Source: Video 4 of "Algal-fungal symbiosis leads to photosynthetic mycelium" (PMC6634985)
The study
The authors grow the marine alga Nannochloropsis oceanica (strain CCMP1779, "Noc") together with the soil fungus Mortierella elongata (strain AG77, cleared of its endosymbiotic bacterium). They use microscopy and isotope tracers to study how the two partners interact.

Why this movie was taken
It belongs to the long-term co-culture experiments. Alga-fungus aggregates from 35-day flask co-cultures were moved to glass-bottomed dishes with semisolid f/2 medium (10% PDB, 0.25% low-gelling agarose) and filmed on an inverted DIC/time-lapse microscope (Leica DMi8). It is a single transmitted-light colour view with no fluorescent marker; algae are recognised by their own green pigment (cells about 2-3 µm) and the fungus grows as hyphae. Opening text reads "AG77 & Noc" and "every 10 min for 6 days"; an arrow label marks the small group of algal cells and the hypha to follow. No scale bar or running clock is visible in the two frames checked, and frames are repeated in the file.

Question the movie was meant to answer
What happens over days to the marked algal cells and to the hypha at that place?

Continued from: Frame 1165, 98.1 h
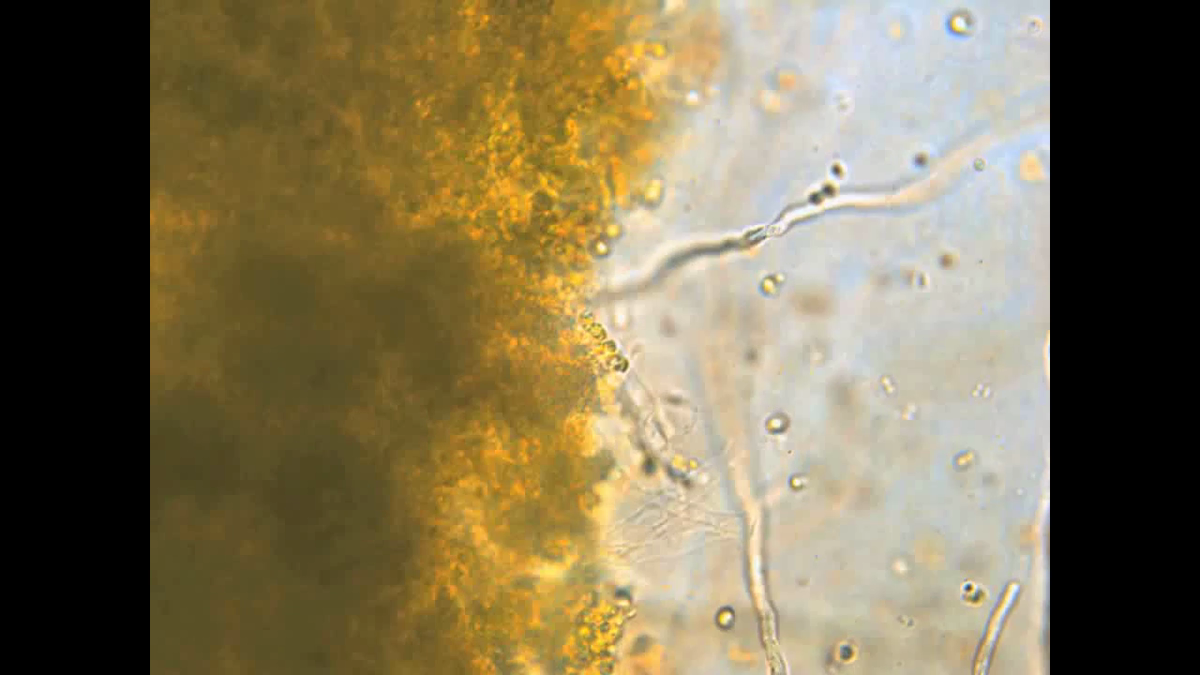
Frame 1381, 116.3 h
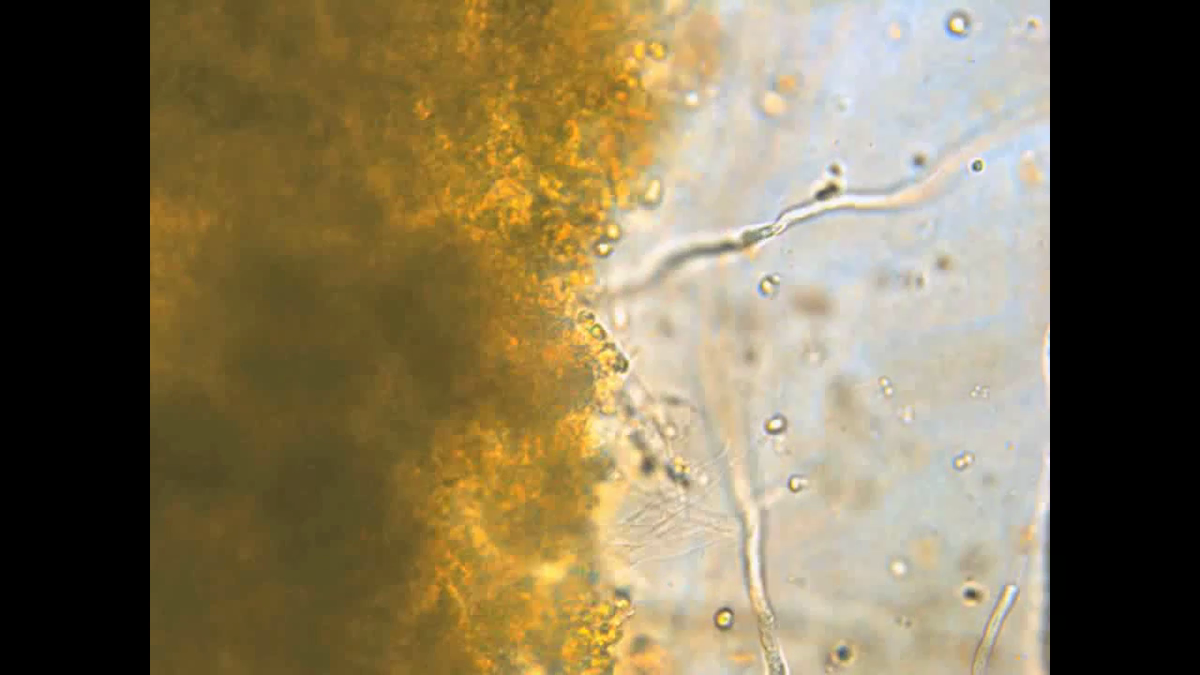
Fungal growth has stalled in view, but one marked alga changes. Near 100 h a cell in the middle of the file turns within about an hour from one rounded outline into two or three small dark bodies, and these persist at 116.3 h while its neighbours keep their outlines and places. It may have cleaved into small daughters, or it may be breaking down; a small tilt or depth shift could also hide most of a cell. The wider-looking space in the file marks this change, rather than cells moving apart. The other marked algae stay pigmented beside the same hypha after almost five days, which argues against rapid digestion of the whole group.

Out in the gel, one elongated alga shows two distinct lobes. The group by the blunt-ended hypha draws into a compact, elongated body from about 104 h, and the pair touching the upper hypha partly overlaps by 116.3 h. Daughters settling or stacking over each other would do this, so these shapes do not undo the divisions. The cluster below the row becomes fainter, through a change of depth or pigment loss.

The hyphae add no visible length and the side branch remains stalled, so these segments are probably mature or resting, although growth outside the view cannot be excluded.

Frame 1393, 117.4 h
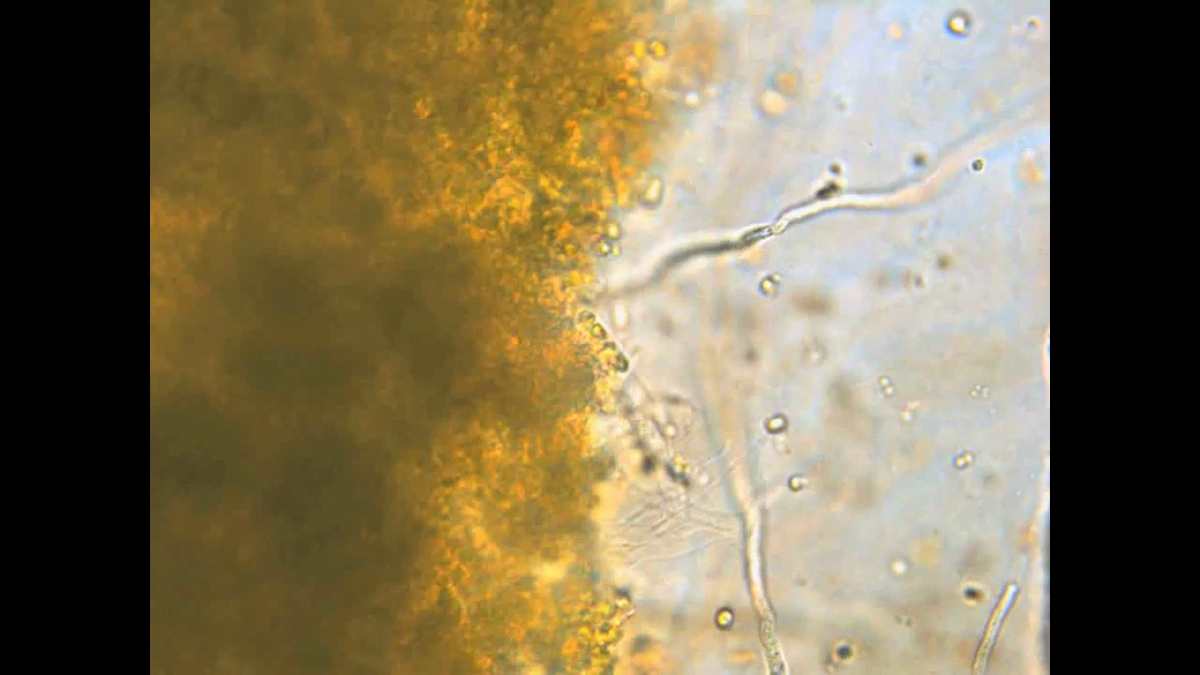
The partnership stays in its slow phase: over about an hour neither partner grows measurably, and *Nannochloropsis* would rarely complete a visible division in that time. The marked algae keep their pigment and order, and the small dark bodies persist in the middle of the file where a larger outline used to be. That change therefore outlasts single frames, but whether it records cleavage, loss or a hidden cell is still open, and enclosure in the hypha remains unproven.

The two-lobed algae in the gel keep their shapes. The daughters against the upper hypha overlap in nearly one outline, as pressed or stacked cells would.

The broad hyphae keep their paths, and the side branch remains stalled beside its alga. The contents at the narrow, kinked stretch of the upper hypha shift only slightly, back and forth, with no sustained flow. This fits a mature or emptied segment, though slow cytoplasmic movement could go unseen in transmitted light.

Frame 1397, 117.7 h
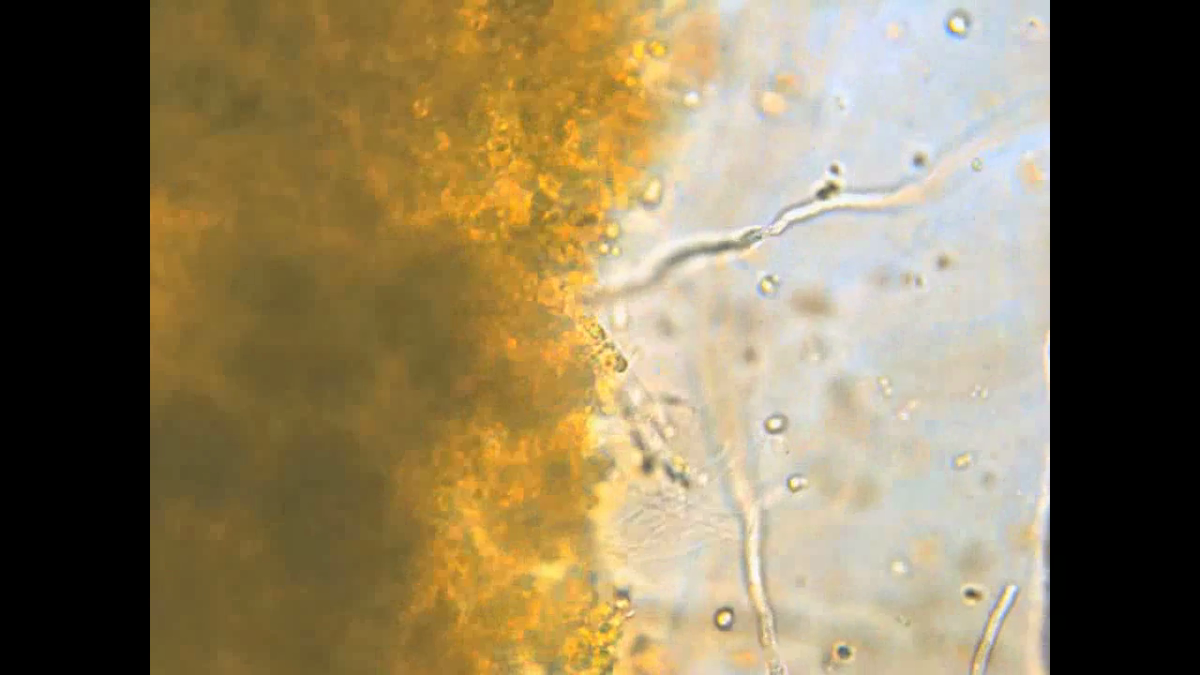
The partnership does not measurably change in these roughly 20 minutes, which is too short for a visible round of *Nannochloropsis* division and shows no burst of fungal tip growth like the one near 19 h. The marked algae stay pigmented and in place along the fine hypha. Their outlines merge, but fine detail is lost across the aggregate and the thin filaments too, so this is image softening rather than lysis, digestion or wall breakdown.

A two-lobed alga out in the gel now looks nearly single for the same reason. Separated daughters would not be expected to fuse, so this neither reverses a division nor helps confirm one.

The broad hyphae keep their paths and the side branch still stops beside its alga. The kinked stretch of the upper hypha looks less granular, but the softening prevents reading this as cytoplasmic movement, and these segments still fit a mature or resting state.

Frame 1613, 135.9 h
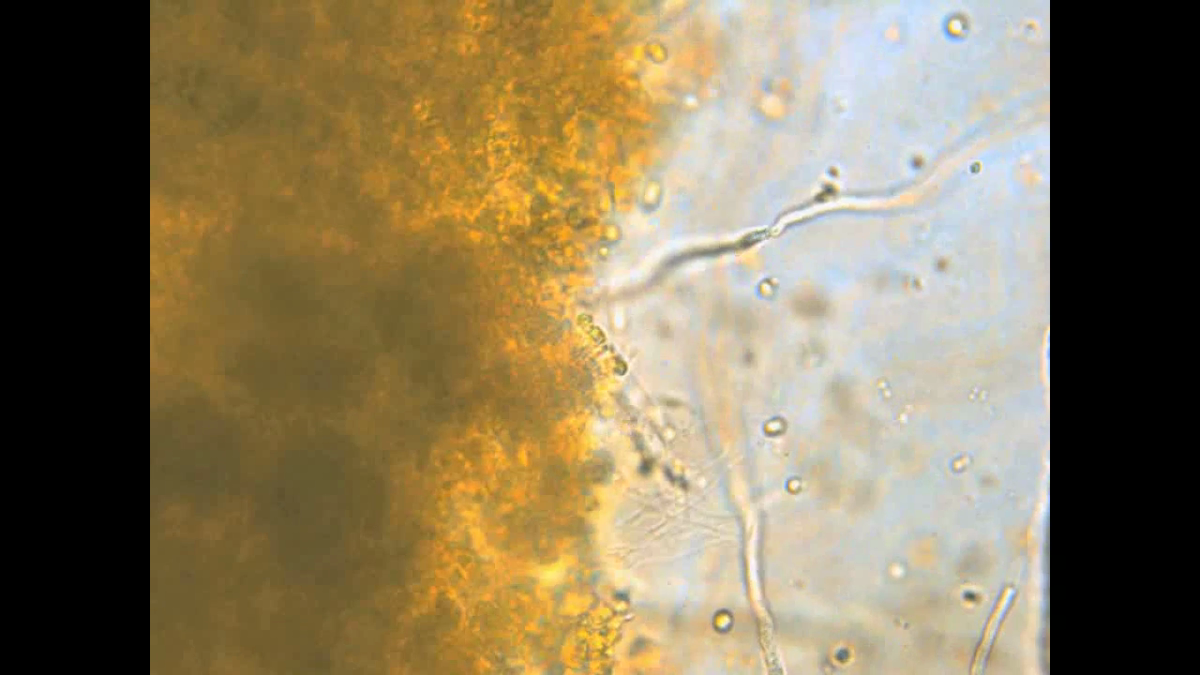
The partnership remains in its slow phase: over 18 h the algae persist and the fungus adds no visible length. The marked *Nannochloropsis* resolve again as rounded, pigmented cells, with two or three at the inner end of the file and one or two at the outer end. Because these outlines return with focus, their earlier merging was optical, not lysis. Between them only small dark bodies are clear, although the cells on either side have kept their places. The cells have therefore not moved apart; a cell there has become small daughters, broken down, or slipped out of the sharp plane. Survival of the others beyond five and a half days beside this hypha further weakens the case for rapid digestion, without showing that the algae are inside it.

Free algae show no sure new division, although *Nannochloropsis* can divide within this time. Crowding, nutrient depletion or low light may be slowing them, but none was measured. The broad hyphae and stalled side branch keep their reach, and the kinked stretch shows only small, reversible changes, consistent with mature or resting segments. The fine filaments below the marked row look sharper but not clearly longer.

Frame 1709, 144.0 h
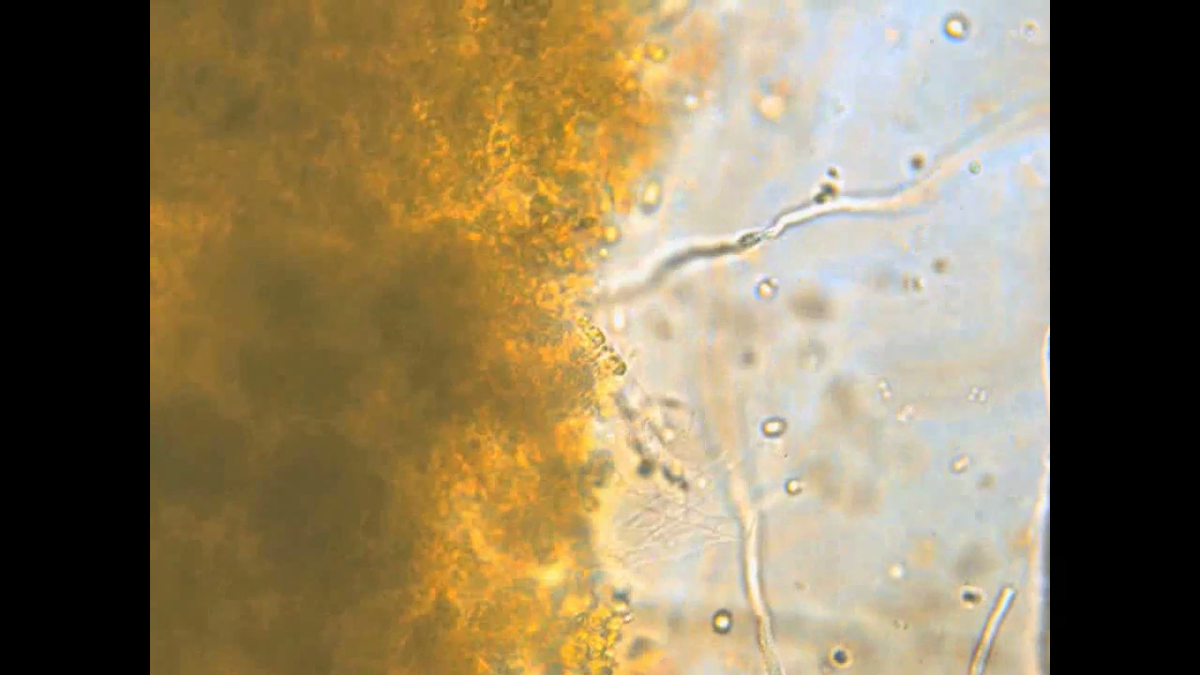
The partnership ends the six days still in its slow phase: neither *Nannochloropsis* nor *Mortierella* measurably grows over these last 8 h, a short time for a visible algal division. The marked algae stay pigmented and in file along the fine hypha, with small dark bodies still in the middle. Slight changes in tint and outline come and go with focus, as in the free algae. The cluster below the row is now faint, from depth or pigment loss.

The broad hyphae keep their paths and the side branch its reach. At the kinked stretch of the upper hypha, a narrow, lens-shaped compartment stands out a little more clearly without travelling along the tube. It is probably a vacuole or a pinched, partly emptied segment, with refocusing contributing.

Over the whole movie, the marked file has persisted and probably grew from about four to five or six cells, although overlap limits the count. No bursting is seen, but loss of one middle cell cannot be excluded. The hypha beside it hardly grew, so its own viability is unproven, while other hyphae from the same margin grew within the first two days. This long coexistence fits algae living inside the fungus, but attachment to its surface would look much the same here.

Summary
*Nannochloropsis* fixes carbon by photosynthesis, while *Mortierella* feeds by absorption and explores by tip growth. Isotope work on this pair shows carbon and nitrogen exchange (PMC6634964), but this movie cannot show it, and the PDB also feeds the fungus.

For about 14 h neither partner visibly grew. The fungus then grew in waves. Between 15.4 and 21.6 h broad hyphae crossed the gel, one advancing perhaps 50 µm in about 1.5 h, and one made a side branch that stopped beside a free alga by about 21 h. Shorter hyphae left the margin below the marked row at about 25 to 26.3 h and 44 to 45.5 h, passed free algae and stopped. After that the hyphae added little visible length, and their beaded contents gave way to smoother lumens, probably through vacuolation or cytoplasm withdrawal.

Free algae divided from about 14 h to the nineties, each on its own schedule. One showed an internal cleft at 22 to 23.5 h and became a small cluster by 80 h; others went abruptly from one round cell to two, near 15.5, 35, 46, 77 and 91 h. The marked file probably grew between 27 and 43.5 h. After about 100 h there was no sure further growth.

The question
The movie answers this partly. The marked algae mostly survive six days, still pigmented and in file beside the same hypha: about four cells at 0 and 25.0 h, and probably five or six from 43.5 to 98.1 h. Division is likely, clearest in the outermost cell at 27 to 30 h, but not countable, because outlines overlap and focus shifts. Near 100 h one middle outline gave way to small dark bodies. These may be daughters, a dying cell or one slipping out of focus. No bursting is visible.

The hypha there keeps its course and hardly grows, while new hyphae emerge nearby. Its viability is unproven. Its paired walls, little more than one algal diameter apart beyond the row, are wide enough for the algae. Entry was never seen, and no frame separates algae inside the tube from algae on its surface.

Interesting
1. Fungal growth came as delayed waves, then stopped in view. The fungus may have adjusted to the fresh medium, then depleted it or withdrawn cytoplasm toward distant tips. The waves are clear, the cause a guess. Wider-field filming with vital and wall dyes, with and without PDB, would test this.

2. Several algae went from one round outline to two within half an hour. This fits daughters formed inside a mother wall that is then shed, as known for *N. oceanica* (PMC11211512), so a round outline can hide finished divisions. I am fairly sure of several divisions but not of any rate. Chlorophyll and wall imaging in z-stacks, comparing attached, distant and fungus-free algae, would give rates.

3. Hyphae met at least three free algae and engulfed none visibly; all later looked divided, at about 36 h beside the side branch, at 46 h against the upper hypha, and by 80 h in the doublet below the row. Contact may be harmless or even helpful, or these algae may simply have kept their own timing, since distant ones divided too. The contacts and divisions are clear, the link is weak. Division times around many live hyphae, killed hyphae and inert fibres could be compared.

